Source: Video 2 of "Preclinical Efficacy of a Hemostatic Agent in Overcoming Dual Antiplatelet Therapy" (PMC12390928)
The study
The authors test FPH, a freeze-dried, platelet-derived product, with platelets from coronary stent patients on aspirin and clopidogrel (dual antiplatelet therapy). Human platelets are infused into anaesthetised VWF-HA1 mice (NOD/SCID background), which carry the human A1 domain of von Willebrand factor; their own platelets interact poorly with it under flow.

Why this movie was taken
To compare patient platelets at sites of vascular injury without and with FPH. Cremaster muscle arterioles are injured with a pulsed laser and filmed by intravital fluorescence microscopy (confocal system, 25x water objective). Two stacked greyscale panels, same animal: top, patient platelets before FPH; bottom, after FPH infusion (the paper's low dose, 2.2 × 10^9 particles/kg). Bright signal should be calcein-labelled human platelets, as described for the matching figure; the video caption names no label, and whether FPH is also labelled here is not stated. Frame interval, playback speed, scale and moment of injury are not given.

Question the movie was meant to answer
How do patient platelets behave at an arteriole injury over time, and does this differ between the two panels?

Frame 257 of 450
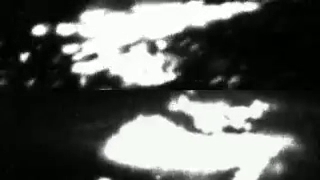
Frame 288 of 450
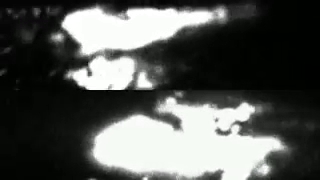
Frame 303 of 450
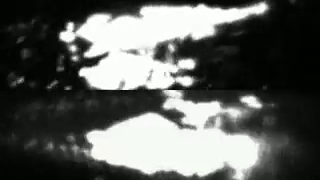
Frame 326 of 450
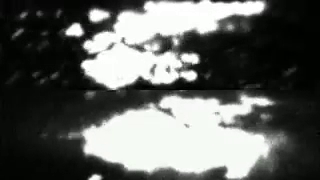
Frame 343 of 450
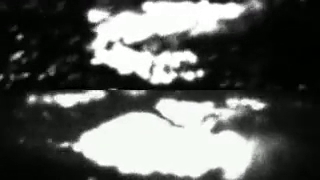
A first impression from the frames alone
The plug after FPH reverses its taper: rounded at the near end and pointed at the far end, then the opposite. Seen: in frames 257-296 the large mass has a rounded near end and a pointed far end. From about 334 the near end is a sharp point and the far end becomes blunt or round (343, 347, 411, 450). Established: shear draws loosely held platelets downstream, so a taper usually marks the downstream side, and flow can reverse in interconnected arteriolar networks. Inference: flow past the plug may have changed direction or pattern near frames 297-334, for example as the lumen narrowed. Alternatively, the depth change at about 301-303 exposed a differently shaped section. The notes call the near end downstream and do not discuss the earlier opposite taper. The assignment of the downstream side depends on this.

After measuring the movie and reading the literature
Plug's taper reversal is mostly a focus change
In this one clot the far end looks blunter mainly because the focus moved, while the near end really did become pointed, and the few objects that could be followed give no sign that blood flow reversed.

Two tests that a claim about flow needs could not be met. No object could be tracked in frames 241-300, when the left end is round, and the right end is never seen again at its early depth. What follows concerns one plug in one recording.

The first reader saw the plug after FPH swap its taper and wondered whether flow had reversed. Both outlines exist, but they arise from separate events.

The right end follows focus. After frame 300 the view enters or leaves one plane seven times, marked by glow and passing platelets on the left; the right end blunts at 4 of 4 entries and sharpens at 3 of 3 exits. The first change takes one frame (300 to 301: tip x 291 to 267, left end unchanged). Against focus alone, the right taper never regains its early 22 px, staying at 12-15 between episodes, so some true rounding may be mixed in. That early value is itself 16 at lower thresholds.

The left end changes later and really. From 308-325 to 326-338, at steady edge blur and without a focus jump, its taper lengthens at 4 of 4 thresholds (6 to 13 px at 200). The change is not steady: it falls back to 8-10 px before rising again near 407, and part of the later variation may be focus.

Direction of flow is only modestly supported. Three of three eye-selected events in this panel go left: a spot at 88-92, loss of a nose at 156 and a clump at 328-346. Automatic tracking found three leftward and two rightward runs, several not true travelling objects. Correlation of fast platelets gave no direction. Brief tip excursions after 300 number 8 on the left and 4 on the right. Left is therefore probably downstream, by inference; wake growth as the cause of the point is untested. The left end had also been pointed earlier, at 124-155, so a left taper needs no reversal.

No independent movie exists: Video S3 left is the same recording. Every listed figure was opened. They plot areas, not shape; the graphical abstract has one +FPH still without flow direction. Thrombi drawn out along flow are already described (PMC4627739), as is slow growth with abrupt embolization (PMC10771506). The claimed reversal is best read as a focus artefact at one end plus ordinary tip growth at the other.

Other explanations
1. Flow reversed near f297-334: about 4%. For: direction is untested in f241-300, and free platelets gave no statistical answer. Against: eye-selected objects go left both well before (f88-92, f156) and after (f328-346); the two ends change at different times (f301 versus f326 on), unlike one reversal.

2. Focus alone at both ends: about 6%. For: L rose by 5 at the f412 plane change and correlates weakly with glow at f334-450. Against: the f326 sharpening has no focus jump, steady blur, and agrees at 4 of 4 thresholds; L did not move at the f301, f307 and f358 plane changes.

3. Real rounding of the right end added to focus, with left growth, no reversal: about 10%. For: R never returns to 22 (12-15 between episodes). Against: the early plane is never revisited, so this cannot be separated from focus.

4. Threshold or saturation: minor for the left end. For the right end the early value is 16 at thresholds 100-150 but 22 at 200, so the apparent before/after drop depends on threshold (16 to 13-15.5 versus 22 to 14).

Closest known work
Nearest: PMC4627739 (passages opened). Model giving "torch-like" thrombi along the flow, said to resemble mouse thrombi after endothelial injury; without carriage of platelets along the surface, growth would oppose the flow. Same: thrombus drawn out along flow. Differs: 2D model, no FPH, no timing of tip gain and loss.
PMC10771506 (passages opened): laser-injury clots; slow growth and stretching versus discrete embolization. Same: slow and abrupt shape changes. Differs: no FPH; taper polarity not in the passages read.
PMC3788741 (passages opened): stagnation zones directly upstream and downstream of an arteriole thrombus. Same: a sheltered wake. Differs: fixed shape.
PMC3502277 (opening of abstract only; not opened): growth versus fragmentation with aspirin and P2Y12 agents.
Left as new: only that one FPH-treated patient-platelet plug lost and regained a pointed left tip; no new principle.

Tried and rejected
Corrected from my first version: I wrote that all brief protrusions after f300 were at the left tip; a check also lists 4 at the right. Frame-to-frame correlation: leaned left in some windows without intervals, not distinguishable from zero when bootstrapped, and the script stopped before the last two windows. Automatic tracking: too few runs, mixed sign, not used as proof. Rows of repeated spots in a frame: order in time unknown, so not used alone. Whole-mass taper before f165 switched components; a fixed left-lobe version was used instead, still failing at f132 and f136 and giving 13 at f148. Width at a fixed distance was noisy at the merged right end. Video S3 left rejected as a replicate.

